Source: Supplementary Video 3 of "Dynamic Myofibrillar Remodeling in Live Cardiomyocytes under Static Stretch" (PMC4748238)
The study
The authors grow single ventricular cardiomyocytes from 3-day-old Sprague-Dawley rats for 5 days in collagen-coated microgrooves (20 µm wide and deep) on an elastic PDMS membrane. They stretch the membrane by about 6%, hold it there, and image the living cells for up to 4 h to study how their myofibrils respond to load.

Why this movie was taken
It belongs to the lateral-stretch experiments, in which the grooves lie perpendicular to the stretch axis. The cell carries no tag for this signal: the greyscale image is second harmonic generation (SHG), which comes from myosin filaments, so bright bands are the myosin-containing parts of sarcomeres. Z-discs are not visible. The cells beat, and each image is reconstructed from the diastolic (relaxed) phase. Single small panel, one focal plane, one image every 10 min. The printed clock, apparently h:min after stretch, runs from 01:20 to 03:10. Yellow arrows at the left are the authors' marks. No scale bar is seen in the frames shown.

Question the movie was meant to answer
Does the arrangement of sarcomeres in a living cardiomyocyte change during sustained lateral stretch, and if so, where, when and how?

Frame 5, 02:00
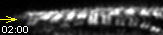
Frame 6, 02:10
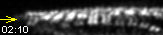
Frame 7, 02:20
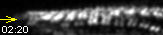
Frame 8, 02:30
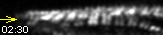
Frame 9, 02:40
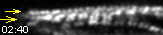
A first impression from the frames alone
One row of slanted A-bands becomes two parallel rows separated by a lengthwise seam. A weak strip along the upper edge from 02:00 resolves at 02:40 into a separate row of A-bands, with a seam beneath it, and lasts to 03:10. The seam partly closes at 02:50 and reopens. The slanted bands were present before the seam, so a bundle already composed of staggered filaments may be parting along an existing internal boundary. Splitting is an inference: sideways addition on an existing template, or an overlying bundle entering focus, would look similar. Splitting makes a distinct prediction, that total ordered myosin across both rows stays roughly constant while its distribution changes.

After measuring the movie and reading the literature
One myosin row becomes two; cause unresolved
In one heart muscle cell held under sideways stretch, a faint second row of myosin bands strengthens beside the main row; the authors already published this as a new row added beside an old one, and the single-plane movie cannot tell that from splitting or a change in the depth being imaged.

Cardiomyocytes can thicken their myofibrils by laying new sarcomeres beside old ones or by parting a bundle lengthwise. The first reader proposed parting. The movie cannot establish it, and the one prediction that could be tried came out against it.

What is seen, in 1 cell: a lengthwise dip between two rows, absent at first, reaching 14% at 02:40, 10% at 02:50 and 15-16% afterwards in columns 35-60, but reaching columns 60-86 only at 03:00. 'One row becomes two' is too strong: a weak upper row is already fitted at 01:20-01:40 in one of two windows, and the junction always shows two maxima. The file's last three frames are copies.

Splitting predicts constant total signal. It rises about 10% from 02:30 to 03:10 and about 22% over the movie, on display grey levels. The main row stays nearly fixed while the upper row strengthens. On the other side, from 02:40 to 03:10 the total is nearly flat (133 to 129), the upper strip gains, the main strip loses, and the gap widens by about 0.9 px. The test is weak anyway: total also rises in Video 4, which the authors call splitting.

Is it a change of depth? The steps at 02:00 and 03:00 are among the top three of 11 in 6 of 6 regions, including separate lower myofibrils, and some regions brighten as others dim. But the 02:40 step, when the row first resolves, ranks only 8th and 9th in the lower-chain regions, and sharpness of the left bundle does not fall. That weakens the depth reading. SHG from staggered sarcomeres can create false patterns, but I could not measure stagger reliably.

I put a changed section through an existing staggered bundle at 40%, the authors' side addition at 35% and splitting at 20%. These are judgements, not measured, and the cause is untested.

Among 4 other movies, Video 4 shows a lasting second row in 2 of 3 windows. In Videos 1, 2 and 5 the row counter is too noisy to show absence. No unstretched movie was available.

The source paper publishes this event in Fig. 5A as template addition and reports splitting in 6 of 11 laterally stretched cells. Guard planes 2 µm above and below were stored but appear in none of its six figures. They would be the cheapest decisive check. Interest is low.

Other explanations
1. Side addition on a template (authors), about 35%. FOR: the upper row strengthens roughly in place beside a main row that hardly moves, in 2 of 2 windows; total rises; the 02:40 step is confined to the upper bundle; same mode shown in Fig. 3B. AGAINST: the main strip falls from 202 to 156 between 02:50 and 03:10; a weak upper row is present early in one window; the 02:00 rise in total is outside the upper strip.
2. Lengthwise splitting (first reader), about 20%. Its own test came out against it: total signal rises about 10% from 02:30 to 03:10 and about 22% over the movie. The main row also does not move aside from the seam as one half of a parting pair would. FOR: from 02:40 to 03:10 the upper strip gains (90 to 134), the main strip loses (187 to 156), the total is nearly flat (133 to 129), and the gap widens from 5.4 to 6.3 px. The conservation test is weak: in Video 4, which the authors call splitting, the total also rises, 5% and 18% in the two windows that gain a row.
3. Noise, gain change or splicing, about 5%. AGAINST: the dip exceeds frames 1-4 and lasts; the lower chains change little at 02:40 (1.12 to 1.17; 1.23 to 1.20). FOR: the strip above the cell has its largest step at 02:40, though it lies close to the upper edge.

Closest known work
PMC4748238 (source, opened): the same event in the same cell, called template addition; splitting is reported in other cells. This is the nearest paper; nothing about the event itself is left as new, only which of the authors' two modes it belongs to.
PMC4676038 (opened, selected passages): zebrafish muscle; bifurcated SHG patterns can be illusory where sarcomeres are staggered. Same signal; differs in being neighbouring fibres and Y-shapes, not a lengthwise seam over time.
PMC12239948 (not opened; abstract): Drosophila sarcomeres divide to add sarcomeres in series; not parallel rows.
PMC8972040 (not opened; abstract): about 20% of thick filament myosin replaced in 10 min in myotubes; bears on labelling tests only.

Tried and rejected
Withdrawn from my first version: (a) that the field changes at every step; 02:40 is not shared by the lower chains. (b) That Video 4 columns 0-60 show a row pattern that comes and goes; the dip was only 1%. (c) That upper and lower structures part by 2.5 px as support for splitting; that compared different myofibrils on a 0.5 px grid. (d) That Videos 1, 2 and 5 lack any new row; the counter is too noisy to say.
In-plane drift: mostly 0-0.5 px between neighbouring frames; translation leaves the left band at correlation 0.85 from 02:30 to 03:10.
Mixture of frames 8 and 12: similar courses in several regions, but both ends are forced; weak.
Longitudinal phase between rows: 23 to 329 degrees, rejected; a half-period upper row appears at only 2 time points, not claimed.
Positive control, Video 4: the profile test finds dips of 18-19% (columns 75-90) and 12, 25, 44, 52% (columns 90-106), none in columns 60-75.

